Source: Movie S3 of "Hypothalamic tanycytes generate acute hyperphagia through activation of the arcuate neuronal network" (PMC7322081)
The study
Tanycytes are glial cells that line the third ventricle of the hypothalamus and send a process into the tissue below (the parenchyma). The authors stimulate tanycytes in mouse brain slices and in living mice, and test whether they signal to other cells and affect feeding.

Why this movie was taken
It belongs to the first part, where a single tanycyte is stimulated without optogenetics. An acute coronal hypothalamic slice, 300 µm thick, is loaded with the calcium dye Rhod-2 AM (brighter when calcium rises) and filmed by multiphoton microscopy (20× objective). A second infrared laser (720-730 nm) is scanned for a few seconds over a small region of one tanycyte to release calcium there. Small Rhod-2-loaded cells deeper in the parenchyma are presumed by the authors to be astrocytes. Single panel in false colour; no colour key, but probably blue is low and green to red to white is high. The stimulated cell is not marked in the frames seen. The slice is probably from a wild-type mouse, as stated for the companion Movie S2. There are 143 frames; frame interval, scale and time of stimulation are not given.

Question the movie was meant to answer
Does calcium change in the tanycyte layer and in the parenchyma when one tanycyte is stimulated, and if so where and when?

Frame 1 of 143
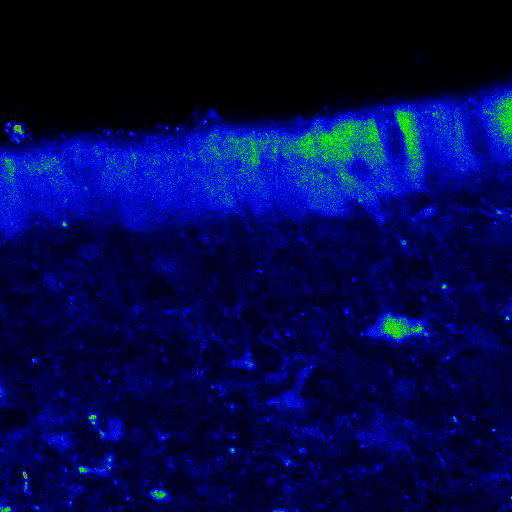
Tanycytes form the wall of the third ventricle here, their cell bodies packed side by side as a continuous band between the dark, fluid-filled ventricle and the hypothalamic tissue. From other work, these glia sense nutrients and transmitters in the cerebrospinal fluid, raise calcium partly by releasing it from internal stores, and can pass the signal on through released ATP and possibly gap junctions. Each also sends a long basal process into the parenchyma, where it could reach astrocytes and neurons. The experiment tests that route: if calcium is raised in one tanycyte, do its neighbours and the deeper cells respond?

At this first frame the system is probably at rest, since no focal flare or travelling front of Rhod-2 is evident, though one frame cannot prove it. The tanycyte band has low to moderate signal, with stronger patches and one bright, elongated cell set between two dark gaps. These differences may reflect uneven dye loading as much as calcium, so only later change will be informative. The parenchyma is mostly dim, probably because neurons take up little of this dye. Scattered small cells, including one bright body with short processes, are the presumed astrocytes; basal processes are barely resolved.

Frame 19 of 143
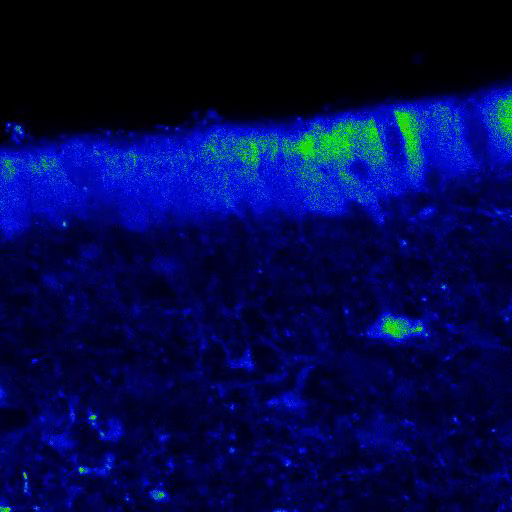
The tanycytes and the deeper cells are still at rest: no cell flares and no front of Rhod-2 moves along the ventricular wall or into the parenchyma. The elongated bright tanycyte, the strong patch beside it and the bright, presumed astrocyte below all keep nearly the same signal throughout. That steadiness supports uneven dye loading, or stable differences in resting calcium, over brief calcium transients caught in the first frame. It also argues against strong spontaneous waves, which gives a quiet baseline for judging any later response.

Part of the tanycyte layer brightens very slightly toward its ventricular side, while small spots in the parenchyma fade and some thin processes there become easier to see. Such gradual, mixed changes fit a small focus drift better than signalling between cells. Stimulation has probably not yet taken effect.

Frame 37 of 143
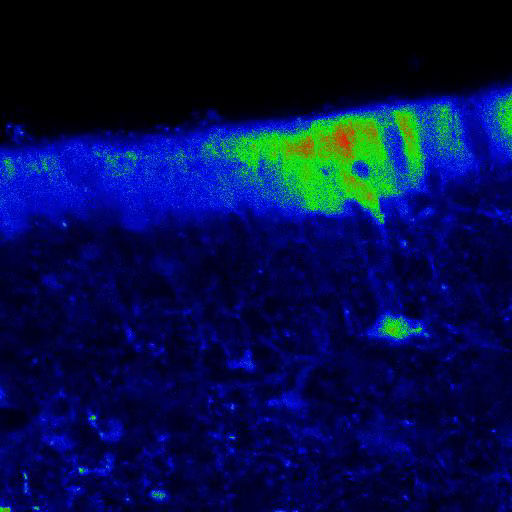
One tanycyte has now raised its calcium sharply and its neighbours are following, so the stimulation has probably just taken effect. After a flat baseline through frame 31, Rhod-2 climbs steeply from 32 to 34 in what looks like a single cell, in both its ventricular part and its tapered basal end, making this the likely target. Adjacent tanycytes rise one or two frames later, and by frame 37 those on both sides have risen, including the elongated bright cell across the dark gap, while the far end of the layer stays at rest.

The stepwise recruitment argues for cell-to-cell signalling rather than direct laser heating of the whole group. Released ATP acting on purinergic receptors, or messengers passing through gap junctions, could carry it; crossing the gap mildly favours a diffusible signal, though cells may touch out of plane.

The basal process shows a little more clearly, extending toward the presumed astrocyte, so calcium may be rising along it. That astrocyte has not yet responded. A second, small branched cell deeper and off to one side flickers at 31-33 and then fades. Its rise starts just before the target's, so it is probably spontaneous activity rather than a relayed response, and later signals in that cell will need caution.

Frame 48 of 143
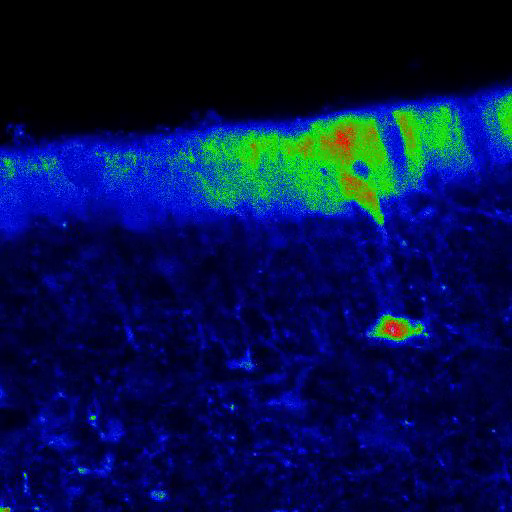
The calcium signal has now left the tanycyte layer and reached the parenchyma: the presumed astrocyte in line with the target cell's basal process fires. Its Rhod-2 stays near baseline through frame 41, edges up by 43-44, then climbs steeply by 46 and 48, about a dozen frames after the tanycyte. That process has meanwhile brightened gradually, so calcium probably travels down it and triggers transmitter release, perhaps ATP, near the astrocyte. Gap junctions are an alternative, since tracer filled into one tanycyte reaches parenchymal astrocytes in mouse slices [PMC6275304]; direct contact is not resolved here. The small branched cell also brightens weakly at 39-48, first in its upright process and then in its body, but it had flickered before the wave, so this cannot be counted as evoked.

Along the wall, recruitment continues in both directions. Toward the far end the front now advances about five times more slowly than at first and that end stays at rest; on the other side a weaker rise reaches the last tanycytes in view at 44-46. The nearest neighbours are already past their peak. On the slow side, newly recruited tanycytes reach high signal first on their ventricular side, then basally; the signal may enter there, although higher starting fluorescence could also explain that order. The target cell stays high, probably through continued store release or calcium entry.

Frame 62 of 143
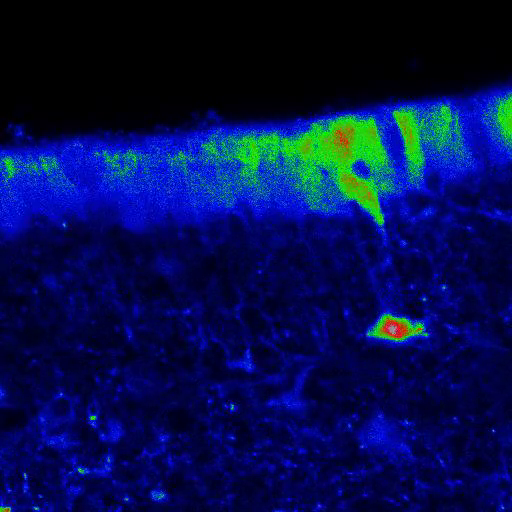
The tanycyte layer is now recovering while calcium activity continues in the parenchyma. Recruitment along the wall has stalled, and the neighbours recover roughly in the order they were recruited: those beside the target were already falling soon after frame 40, the last to join only from about 50. By 62 most have lost about half to two-thirds of their rise, near and far alike. They are probably pumping calcium back into stores and out of the cell as the triggering signal fades. The target has lost only about a fifth of its rise, so its larger load, or continuing release or entry, outlasts the relayed response; laser injury could also slow its recovery.

The presumed astrocyte does not simply decay: its core dims from 50 to about 55-57, then rises again steeply by 60-62. That rebound suggests a second release from its own stores, as in the calcium oscillations of other astrocytes, or renewed transmitter input.

Deeper still, a larger, diffuse cell body brightens by roughly half within about five frames, to a peak at 62. It may be a second responder, perhaps relayed through the astrocyte; a change this quick, with a nearby diffuse cell unchanged, is less easily explained by slow focus drift.

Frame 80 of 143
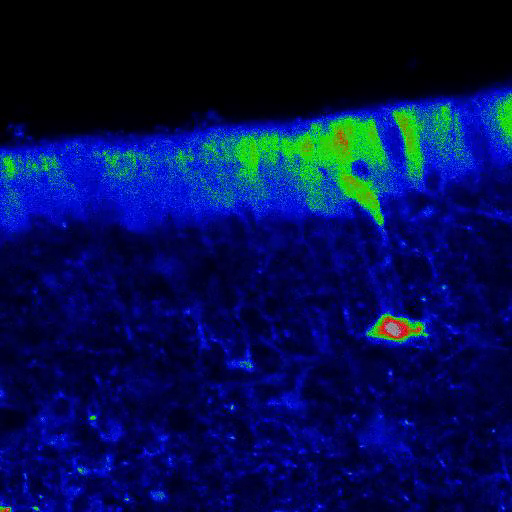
The parenchymal response is now outlasting the tanycyte that triggered it. The target tanycyte clears calcium slowly, losing Rhod-2 signal in its ventricular part and tapered basal end, yet the presumed astrocyte finishes its steep rebound by about frame 63, creeps higher to the mid-70s and then holds. It is therefore not simply copying its input; repeated store release with store-operated calcium entry could sustain the rise, although continued transmitter or calcium overload is also possible.

The wall is becoming active again away from the target. At 66-70 a tanycyte at the resting far end, well beyond where the first wave stopped, raises its calcium within a few frames and holds it. No signal is seen crossing the cells between, so this is probably independent, spontaneous activity. Then, at 79-80, a group of previously recruited tanycytes some distance from the target starts to brighten together.

The small branched cell brightens in its body at 79-80, after a one-frame flash of its upright process at 74. Since its body flickered before the wave too, this could be its own activity rather than a relay. The larger, diffuse cell has fallen back only partly and stays above its resting level, so it remains a possible weak responder.

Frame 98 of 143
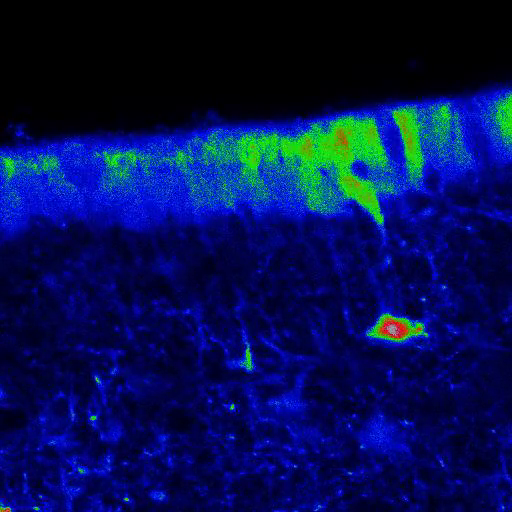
A second calcium wave passes through the tanycyte layer, and it does not come from the target. From about frame 80 a group of tanycytes on the far-end side brightens almost together, the rise reaches cells farther along by 82-84, peaks near 85-86 and largely recovers by 98. In the middle of the group the new rise is about half to two-thirds as large as the first and brings the cells back to, or close to, their earlier peak. Ventricular halves lead basal halves slightly. The target keeps its slow decline and the cells on its other side change little, so focus drift does not explain the wave. Partly refilled stores responding to lingering ATP, or spontaneous release in cells already primed, could.

In the parenchyma the presumed astrocyte has stopped climbing: its high-calcium core holds, then shrinks by frame 98, so clearance is probably beginning to outpace release and entry.

The small branched cell's body fades through frame 89; then Rhod-2 jumps at 92-94 in its upright process, which stays bright and lights farther toward the ventricle by 98, while the body rises less. The diffuse deeper cell also steps up at 93-99. A local store release within the process, as known in astrocytes elsewhere, could explain the jump. The parenchyma sharpens slightly around this time, so a small focus shift may add to both changes, and the delay leaves spontaneous activity possible.

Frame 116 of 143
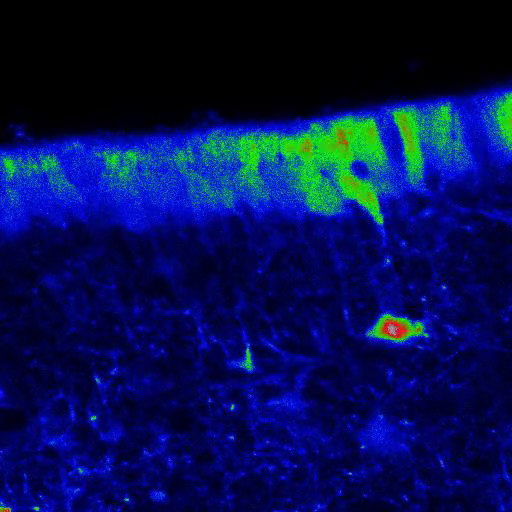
The responding cells do not settle together: the presumed astrocyte dips and turns upward again while the tanycyte layer is mostly quiet. The astrocyte's high-calcium core shrinks to about half by frame 108, then regrows from about 112 to 116. This is its second dip and recovery, which fits slow oscillation by its own store release and refilling better than a passive plateau. The target tanycyte meanwhile changes little, with release or entry probably almost balancing clearance; damage or overload could also hold its signal up.

No wave runs along the wall, but single tanycytes act on their own. Far from the target, a cell beside a dim group flares at 105-107, most strongly toward the ventricle, and has nearly recovered by 113, without recruiting its neighbours. A tanycyte right beside the target brightens basally at about 100-103 and stays raised, and cells at the opposite edge of the field begin a slow rise from 112. The brief, isolated flare is too fast for focus drift and shows that distant tanycytes can raise calcium without a visible front from the target.

The small branched cell's upright process falls back slightly by 104 and then holds well above its resting level, with its body also raised; sustained entry or a small focus shift would both fit.

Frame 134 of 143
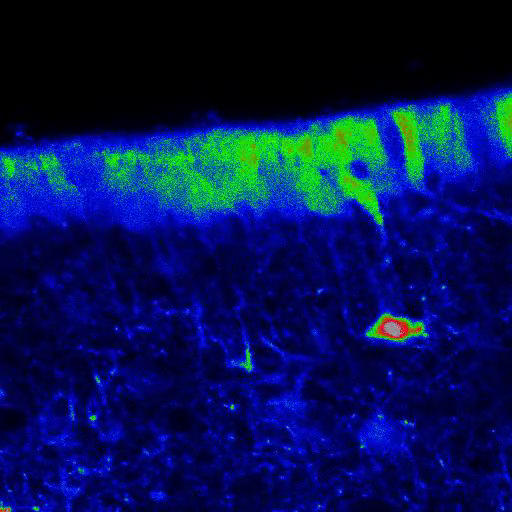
A further calcium wave now spreads through the tanycyte layer, and it starts in cells some distance from the target. From frame 126 to 127 Rhod-2 climbs in a small group of obliquely lying tanycytes, on the ventricular and basal sides almost together and more strongly basally. By 128-130 it has spread both ways, toward the far end and, more weakly, back toward the target, stopping short of it. By 134 it has moved farther along toward the far end, as the first site levels off. The target itself does not flare again and the surrounding parenchyma changes little, which argues against focus drift as the main cause.

These cells lie where the first wave was slow and weak, and they took part in the second as well; this rise is their largest. Stores that have refilled, perhaps with sensitised release, could allow that. The trigger may be lingering ATP, feedback from the parenchyma or spontaneous activity. Spread in two directions from a new origin fits relay between neighbouring tanycytes better than renewed output from the target.

The presumed astrocyte was already rising before this wave began and keeps rising smoothly through it, so the wave did not start its climb. Tanycytes at the opposite edge of the field also continue a slow rise. No new deeper cell clearly responds.

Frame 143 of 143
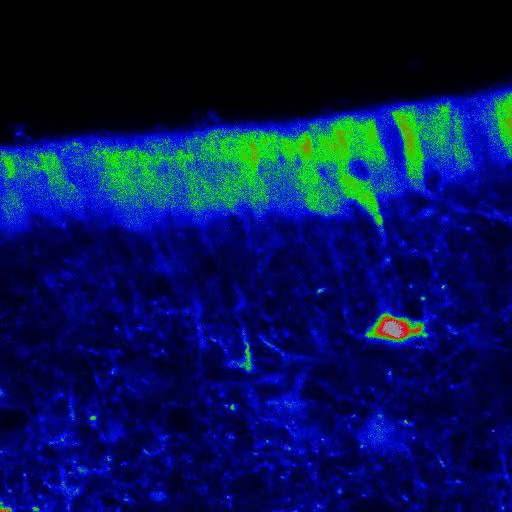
The latest calcium wave keeps moving along the tanycyte layer, away from the target. The cells where it began lose some Rhod-2 signal basally, while tanycytes farther along brighten progressively through frame 143, in several of them on the ventricular side before the basal side. Rise in one group as another falls fits relay between cells, probably by ATP or gap junctions, with calcium cleared behind the front. The front moves slowly and largely ends beside a dim group of cells, which may be unresponsive or poorly loaded; slight basal brightening beyond them is uncertain.

The target declines a little and the presumed astrocyte holds its high calcium almost without further growth, so neither tracks this wave. The small branched cell's upright process steps up once more at 135-136 and stays there; given its earlier flickers, this may be its own activity.

Overall, stimulating one tanycyte was followed first by its neighbours, then by one clear parenchymal responder, and later by two further waves in the wall whose trigger remains unknown. In the companion recording (Movie S2), one tanycyte brightens before the main wave and later rises also appear away from the first cell, so spontaneous activity is a real alternative. The movie ends before recovery is complete.

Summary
Tanycytes line the third ventricle and send basal processes into the hypothalamic parenchyma, so calcium raised in one could be relayed along the wall and inward. Through frame 30 the slice was quiet. From 32 to 34 Rhod-2 jumped in one tanycyte, the presumed target, and by 37 its neighbours on both sides had followed; the front then slowed and stalled by about 50. The target's basal process brightened gradually, and the presumed astrocyte in line with it began rising at 43-44 and climbed steeply by 46-48. Neighbours recovered in the order they were recruited, losing about half to two-thirds of their rise by 62, probably by pumping calcium into stores and out of the cell; the target lost only about a fifth. The astrocyte dipped at about 55, rebounded by 63, held high, dipped again at about 108 and rose to the end. Two further waves crossed the wall on one side, at 80-86 and from 126 to 143, both starting away from the target. ATP or gap junctions could carry these signals; the movie identifies neither. In tanycytes, P2Y1 receptors carry sweetener-evoked waves [PMC5363357], and Cx43 junctions couple them to each other and to astrocytes [PMC6275304].

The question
Yes: calcium changes in both places, but the movie answers only partly. Along the wall, the presumed target rises from 32, neighbours by 37, and separate later waves run at 80-86 and 126-143. In the parenchyma, one presumed astrocyte clearly responds from 43-48 and is high at the end. A diffuse deeper cell, rising at 58-62 and again at 93-99, is a possible weak responder. A small branched cell, whose process brightens from 92, is doubtful because it flickered at 31-33, just before the wave. Where and in what order are therefore fairly clear. Cause is less so: the target and stimulus time are unmarked, there is no unstimulated or blocked control, and cell identity is presumed. Without a frame interval, delays cannot be given in seconds. No neuronal response can be judged.

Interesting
1. The presumed astrocyte dips, rebounds and dips again while the target declines steadily. It may run slow oscillations from its own store release and entry, though overload could help keep it high. The time course is clear, the mechanism uncertain. Test by blocking IP3 receptors or store-operated entry after the first rise, with a viability dye.

2. The same tanycytes fire in repeated waves that start away from the target and spare it; the last spreads both ways, and in its first cells is larger than the earlier ones. Refilled stores, lingering ATP or parenchymal feedback could trigger them, or they may be spontaneous: one far tanycyte flares alone at 105-107, and in Movie S2 one brightens before the main wave. I am sure of the rises, unsure of their link to stimulation. Compare long unstimulated recordings, then add apyrase, purinergic blockers or gap-junction blockers.

3. The clear responding astrocyte lies in line with the target's basal process, while most other deeper cells stay quiet. Tanycytes may signal to selected partners, but poor loading could hide others. This is one case, so confidence is moderate to low. Stimulate different tanycytes, using genetically encoded calcium sensors in astrocytes, and trace contacts by electron microscopy.

